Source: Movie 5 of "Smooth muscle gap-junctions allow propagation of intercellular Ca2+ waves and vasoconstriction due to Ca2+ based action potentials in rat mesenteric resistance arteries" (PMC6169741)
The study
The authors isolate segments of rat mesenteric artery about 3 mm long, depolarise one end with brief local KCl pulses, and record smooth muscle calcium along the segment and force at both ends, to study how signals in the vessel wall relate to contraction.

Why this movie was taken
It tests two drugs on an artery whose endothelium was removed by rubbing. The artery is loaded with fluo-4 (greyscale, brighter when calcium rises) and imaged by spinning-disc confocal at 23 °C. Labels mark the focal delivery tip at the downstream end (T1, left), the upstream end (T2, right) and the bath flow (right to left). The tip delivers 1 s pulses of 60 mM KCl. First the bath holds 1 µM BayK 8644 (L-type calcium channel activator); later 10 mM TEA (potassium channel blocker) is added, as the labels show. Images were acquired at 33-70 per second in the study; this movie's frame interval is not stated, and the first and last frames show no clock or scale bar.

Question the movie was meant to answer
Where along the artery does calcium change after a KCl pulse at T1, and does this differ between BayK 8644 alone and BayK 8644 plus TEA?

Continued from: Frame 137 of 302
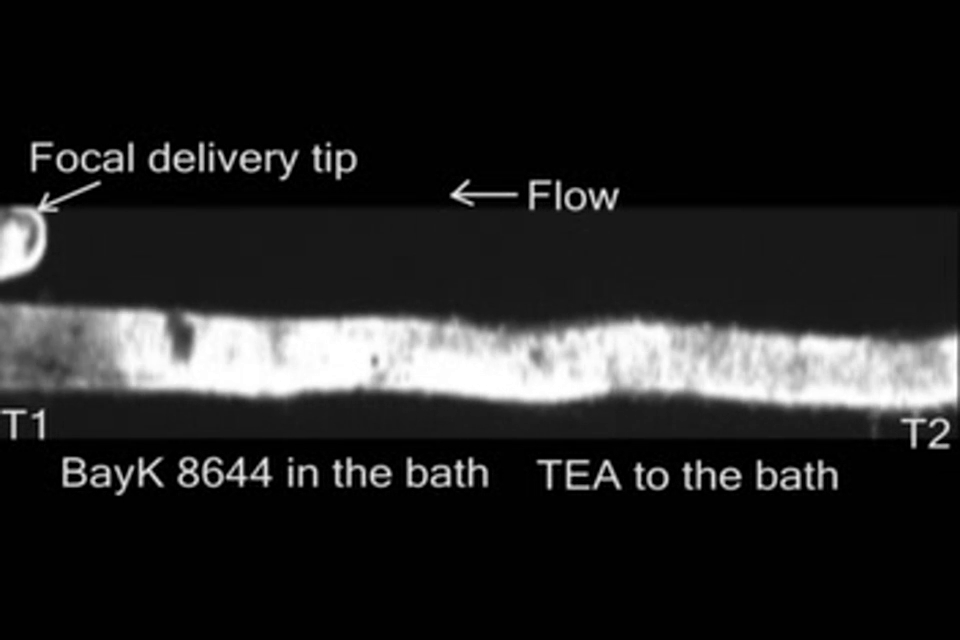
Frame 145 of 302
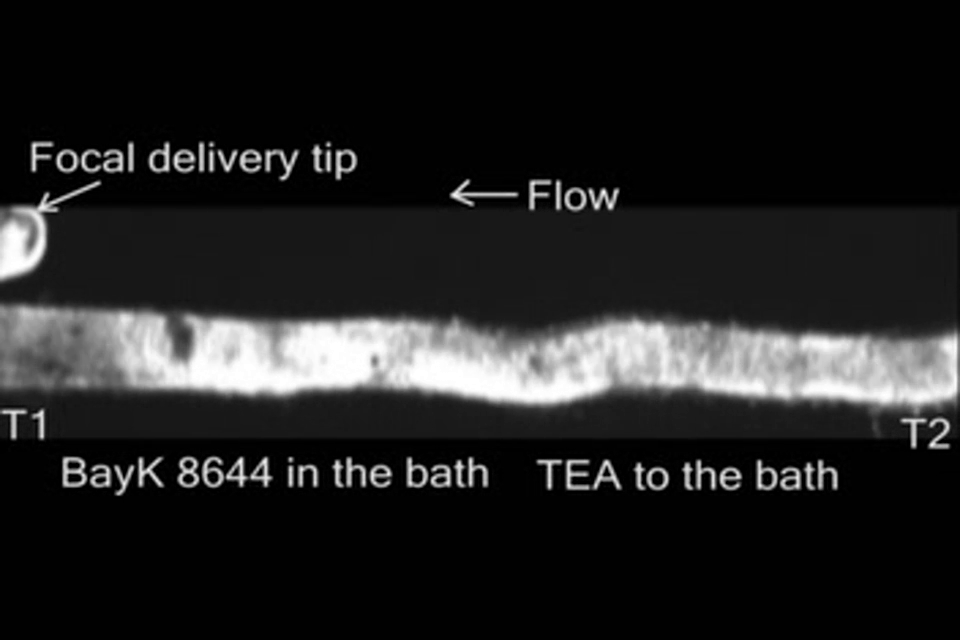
The third calcium wave completes its run at T1, and the muscle then clears calcium with no fourth rise. Fluo-4 at the T1 end steps up in frames 138-139, last of all the segment, and then resumes its fall. The cells next to the KCl tip can therefore still be excited by a wave arriving from upstream, so they were not left inactivated by the pulse.

From the middle to T2, fluo-4 falls smoothly and the crosswise stripes sharpen. The cells have probably repolarised at least partly, letting L-type channels close or inactivate while pumps and exchangers remove calcium. The slow fall suggests that BayK 8644 and TEA still prolong some entry, though slow extrusion at 23 °C would look similar.

Contraction continues to deepen a little as calcium falls: the whole vessel narrows by a few percent more, and the midsection's upper border draws further inward. Myosin light chains probably remain phosphorylated, and cross-bridges keep cycling, after calcium starts to drop. Part of the midsection's change is bending, probably from uneven force. Tissue moving out of focus could exaggerate the dimming there, but T2 dims with little movement.

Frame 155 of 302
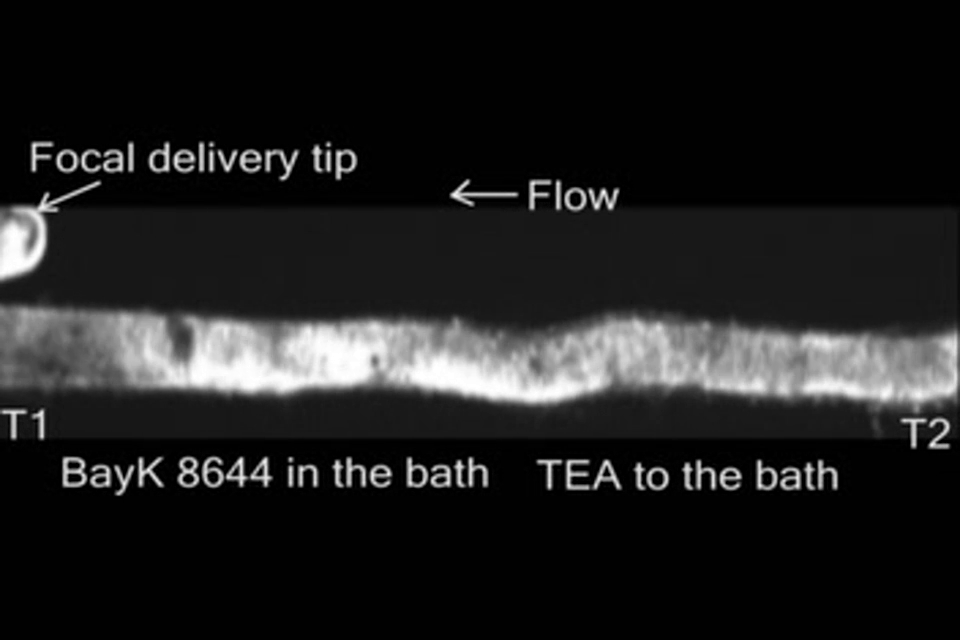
The muscle keeps clearing calcium without firing again. Fluo-4 falls smoothly and almost together from the middle to T2, with no moving edge, so each stretch seems to be recovering on its own rather than following a returning wave. T1 dims only slightly. The decline is slow, and the midsection remains well above its resting level. Pumps and exchangers are therefore probably only modestly ahead of residual entry through L-type channels held open by BayK 8644, although cool muscle or slow dye unbinding could also contribute.

The wall hardly moves now: the midsection keeps its bend and the muscle near T2 stays narrowed. Continued dimming in a nearly still vessel makes loss of focus a less likely explanation for the fall. Contraction has stopped deepening but has not visibly reversed, which suggests that myosin light chains remain phosphorylated or that slowly detaching cross-bridges hold the shortening. Calcium may also still be high enough to sustain it; force itself is not visible here.

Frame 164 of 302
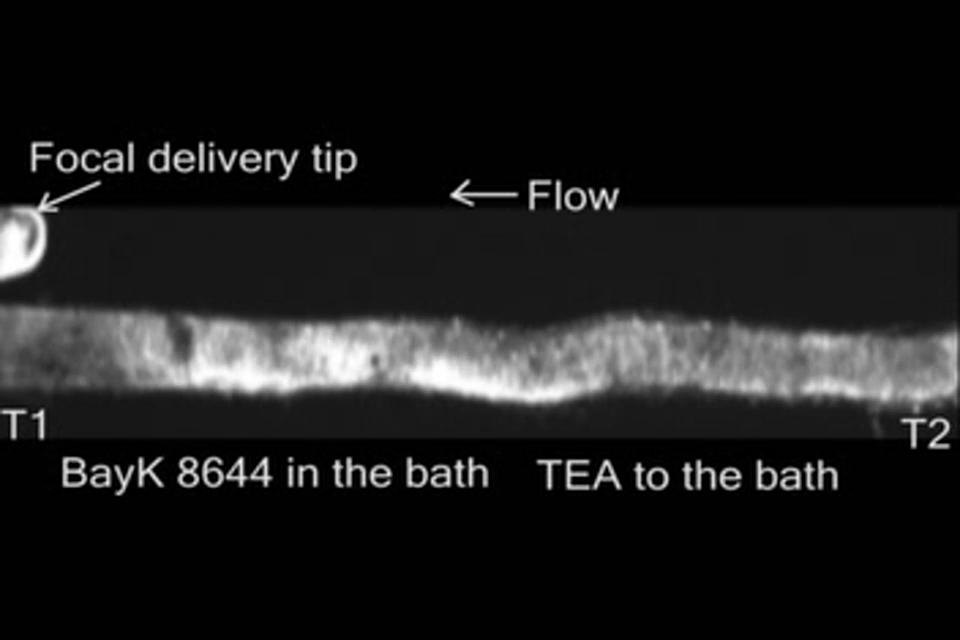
The muscle continues its slow, quiet recovery, still with no new firing. Fluo-4 slips a little further from the middle to T2, evenly and without a moving edge, while the midsection's lower wall stays brightest and T1 hardly changes. Calcium removal is therefore still only slightly ahead of entry or release. Repolarisation is probably incomplete while TEA holds back potassium current, leaving some BayK-primed L-type channels open; slow extrusion in cool muscle would look similar.

The small calcium differences between neighbouring groups of cells persist as the signal falls, which could reflect uneven recovery but also uneven dye loading or focus.

The vessel keeps its bend and its narrowing near T2, so the muscle has not visibly relaxed. Residual calcium may still be enough to keep myosin active, or slowly detaching cross-bridges may be holding the shortening.

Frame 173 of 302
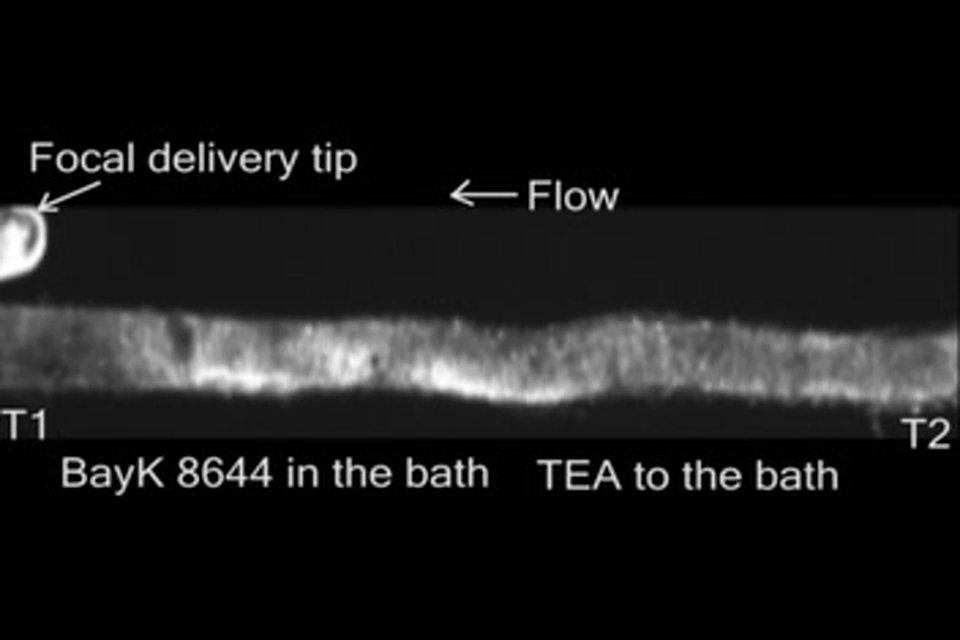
The muscle keeps lowering its calcium without firing again, and the fall is now clearest in the stretch just upstream of the dark patch, where fluo-4 had stayed brightest. The near-saturated area there shrinks gradually, while the middle and T2 dim more modestly and T1 barely changes. The larger drop where the signal was highest would fit pumps and exchangers working faster at higher calcium, although a proportional decline everywhere, or dye coming off its ceiling, would look much the same.

Nothing indicates that BayK 8644 or TEA has been removed, so recovery probably proceeds despite them, through L-type channel inactivation and partial repolarisation by potassium channels that TEA spares.

The bend and the narrowing near T2 remain, so the muscle shows no visible relaxation. Shortening is outlasting much of the calcium fall, but calcium is still above rest, so this does not yet separate continued myosin activation from slowly detaching cross-bridges.

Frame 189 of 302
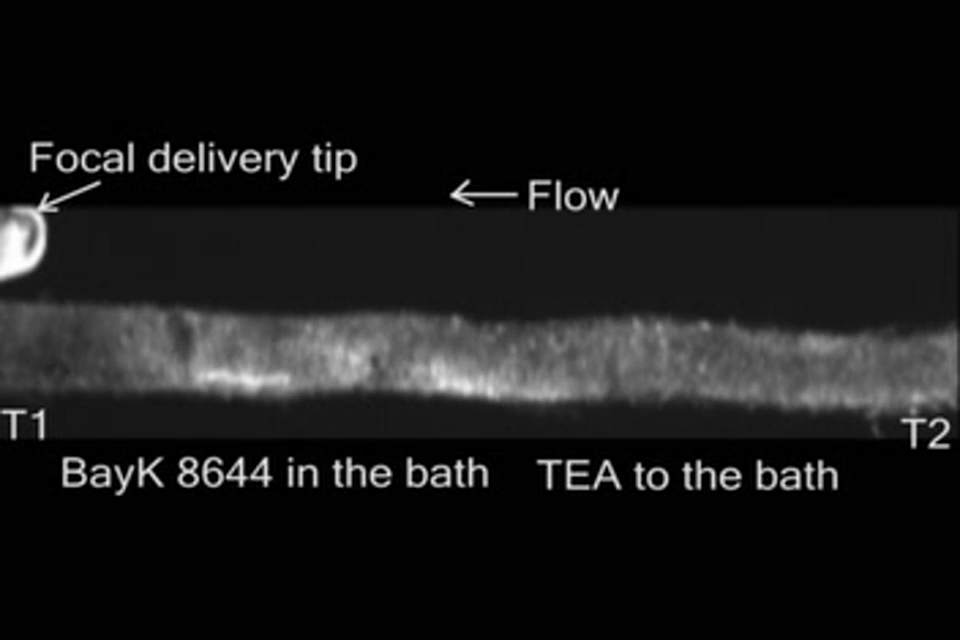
The muscle is starting to relax as its calcium falls further. The vessel widens by roughly 4-10% along most of its length, including T1 and the stretch toward T2, and the midsection's bend flattens as its upper border moves back outward. Myosin light chain phosphatase probably now begins to outpace a less active myosin light chain kinase, and cross-bridges detach. Passive recoil of the mounted segment could help, and force itself is not visible.

Fluo-4 fades smoothly from the dark patch to T2 without a moving edge or new firing, so removal still exceeds entry despite BayK 8644 and TEA. The lengthwise streak fades much less than the muscle around it and stands out again. It therefore contributed part of the high signal upstream of the dark patch, and its persistence supports a source separate from the muscle response, probably trapped dye or a damaged cell.

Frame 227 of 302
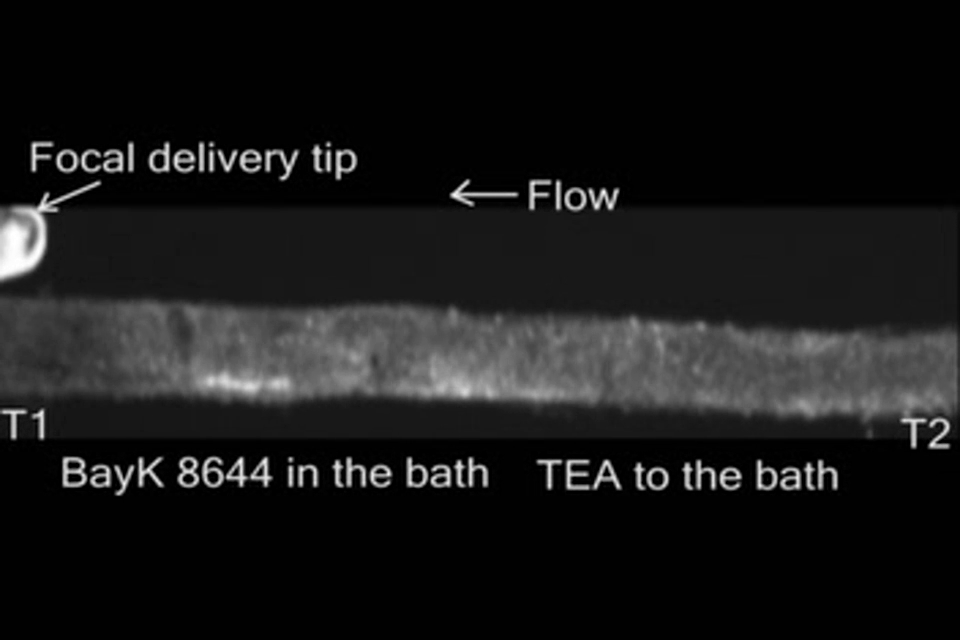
The muscle is now relaxing clearly, as its calcium falls toward a dimmer, more even level. The vessel widens by about a further tenth from T1 to near T2, and the last of the bend nearly straightens. Dimming would tend to make the edges look narrower, so this widening is probably real. T1 is close to its width before the second pulse, whereas the muscle from the middle to T2 is still more than a tenth narrower. With less calcium-calmodulin to drive myosin light chain kinase, phosphatase probably now dominates and cross-bridges let go, well after calcium began to fall, although passive recoil may help.

Fluo-4 drops mostly in the first third of the interval, clearest in the bright cells upstream of the streak and along the midsection's lower wall, then falls only slowly. Near T1 it is back at its level before the pulse, but from the middle to T2 it remains about a fifth higher. No wave or local flash appears, so BayK 8644 and TEA, while apparently still present, do not make the muscle fire again in this interval. The streak still persists, as expected if it lies outside the response.

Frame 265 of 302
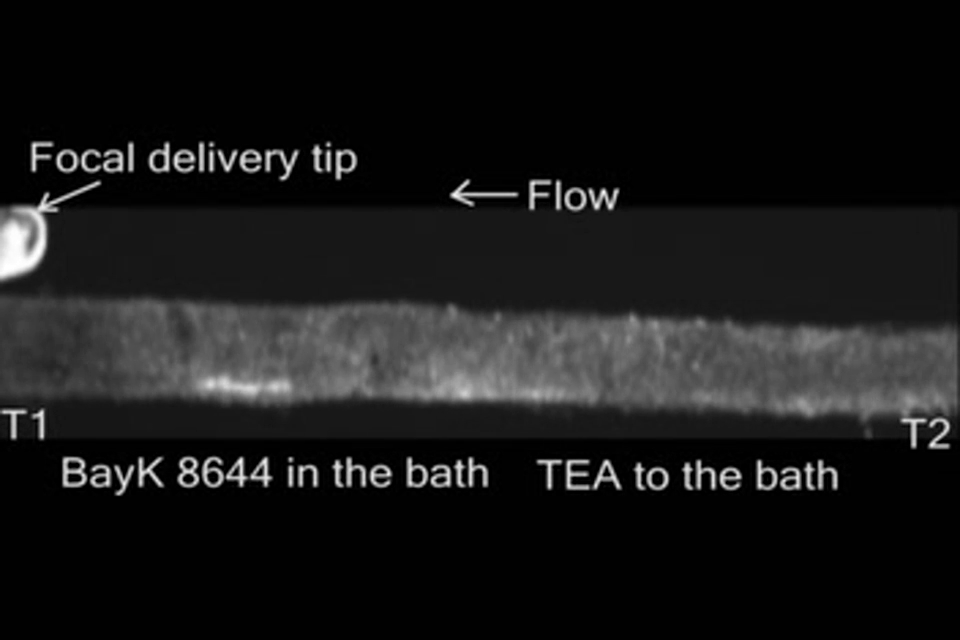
The muscle is in the slow tail of its recovery, with no new firing. Fluo-4 hardly changes: T1 is at its level before the pulse, while the stretch from the middle to T2 has settled about a fifth above it. The calcium there may still be slightly raised, although a narrower, thicker wall also packs more dye into the image.

Relaxation slows to a few percent and leaves the vessel almost straight but not fully open. T1 is within a few percent of its width before the pulse, yet from the middle to T2 the vessel remains about a tenth thinner. Some myosin there is probably still active, sustained by residual calcium or by light chains that are not yet dephosphorylated.

With both drugs apparently still present, the muscle is excitable without firing continuously in this stretch. Silence now does not show that the third wave needed KCl, since it began near T2 and similar waves arise without KCl under these drugs in another artery of the study. Whether the muscle could conduct again is untested without another pulse.

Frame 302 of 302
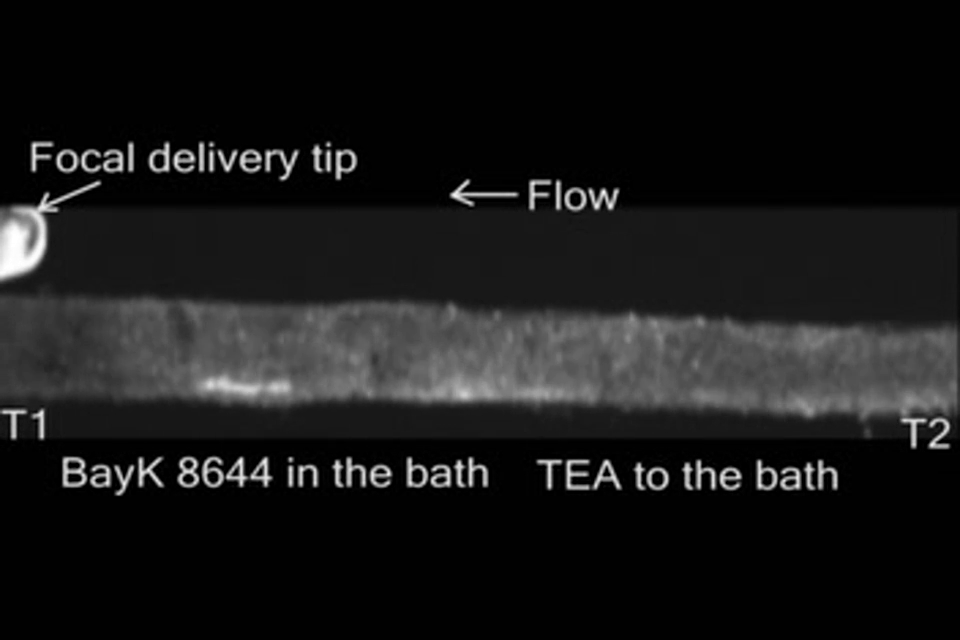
The muscle has settled without fully returning to its starting state. Fluo-4 slips only slightly further, mostly in the midsection, with no wave or local flash, and the borders move outward by at most a percent or two. T1 has recovered its calcium and nearly all its width, but from the middle to T2 fluo-4 stays about a fifth above its level before the second pulse and the vessel about a tenth thinner. Calcium entry and removal there are probably close to balance at a slightly raised level, leaving some tone.

Taken together, the movie shows that with BayK 8644 alone the KCl pulse raised calcium only near T1, with a slight local contraction, whereas after TEA was added a pulse was followed by two waves from T1 to T2 and a third from T2 back to T1, with contraction along the whole segment. With the endothelium rubbed away, the muscle layer is the likely conductor, and TEA-sensitive potassium channels the likely brake. Membrane potential was not recorded here, and a single pulse per condition, in fixed order, cannot show how reliably this happens or whether TEA would suffice without BayK 8644.

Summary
Smooth muscle cells in this artery wall respond to depolarisation by admitting calcium through L-type channels, which BayK 8644 primes; potassium channels oppose this. Times are frame numbers, because the movie gives no clock.

With BayK 8644 alone, a KCl pulse (label at frame 10) raised fluo-4 only near T1, within about the first tenth of the segment, with a local narrowing of about 5%; fluo-4 had recovered by 74. The TEA label appeared at 75, and two recordings seem to be joined at 97-98. The muscle stayed quiet in the frames shown until the next pulse (label at 108). A calcium wave then left T1 (110-111), passed the earlier limit (112), advanced against the flow without weakening and reached T2 at 118. Muscle cells probably fired L-type action potentials and depolarised coupled neighbours, because TEA had reduced the opposing potassium current.

A second wave left T1 at 115, before the first had arrived, and reached T2 at 122. A third began near T2 at 127-128 and travelled back, reaching T1 at 138-139. Narrowing was measurable by 120, deepened along the whole vessel to about 150-155, and was strongest from the middle to T2. Calcium then fell slowly; widening was clear by 189. By 302 T1 was close to its starting state, but from the middle to T2 the vessel was still about a tenth thinner and fluo-4 about a fifth higher than before the pulse.

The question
With BayK 8644 alone, calcium rose only in muscle near T1. With BayK 8644 plus TEA, it rose along the whole visible segment, as two moving fronts from T1 to T2 (110-122) and one from T2 to T1 (127-139). The movie answers where calcium changes, and that the two conditions differ, clearly for this artery.

It answers why only partly. Travel against the flow, undiminished brightness, conduction in both directions and removed endothelium favour regenerative conduction through muscle, restrained by TEA-sensitive potassium channels. In other work on rat mesenteric arteries, BayK 8644 evoked depolarising spikes once nitric oxide was lost, and nifedipine abolished them [PMC7418934]. Membrane potential was not recorded here, however, and endothelial removal cannot be verified. One pulse per condition in fixed order leaves reliability untested, and there is no TEA-only test.

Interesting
1. One pulse was followed by three waves, the third running from T2 to T1. Upstream muscle may fire by itself, or the second wave may return from beyond the visible end. Another artery of this study, with endothelium, made T2-to-T1 waves without KCl under the same drugs. Number and direction: sure; origin of the third: unsure. Image the whole segment faster, record membrane potential at both ends, and compare many trials with and without KCl.

2. The third wave crossed more slowly than the first two, and its rise was smaller toward T1. Incomplete recovery of L-type channels could slow it, but direction or bending might matter too. Slowing: fairly sure; cause: unsure. Give paired pulses at varied intervals from each end.

3. Contraction outlasted calcium after both pulses, and the middle-to-T2 stretch stayed thinner at the end. Sustained myosin phosphorylation, slowly detaching cross-bridges or slightly raised calcium could hold it. Lag: fairly sure; mechanism: unsure. Compare ratiometric calcium, force and myosin light chain phosphorylation over time, at 23 and 37 °C, with and without Rho-kinase inhibition.

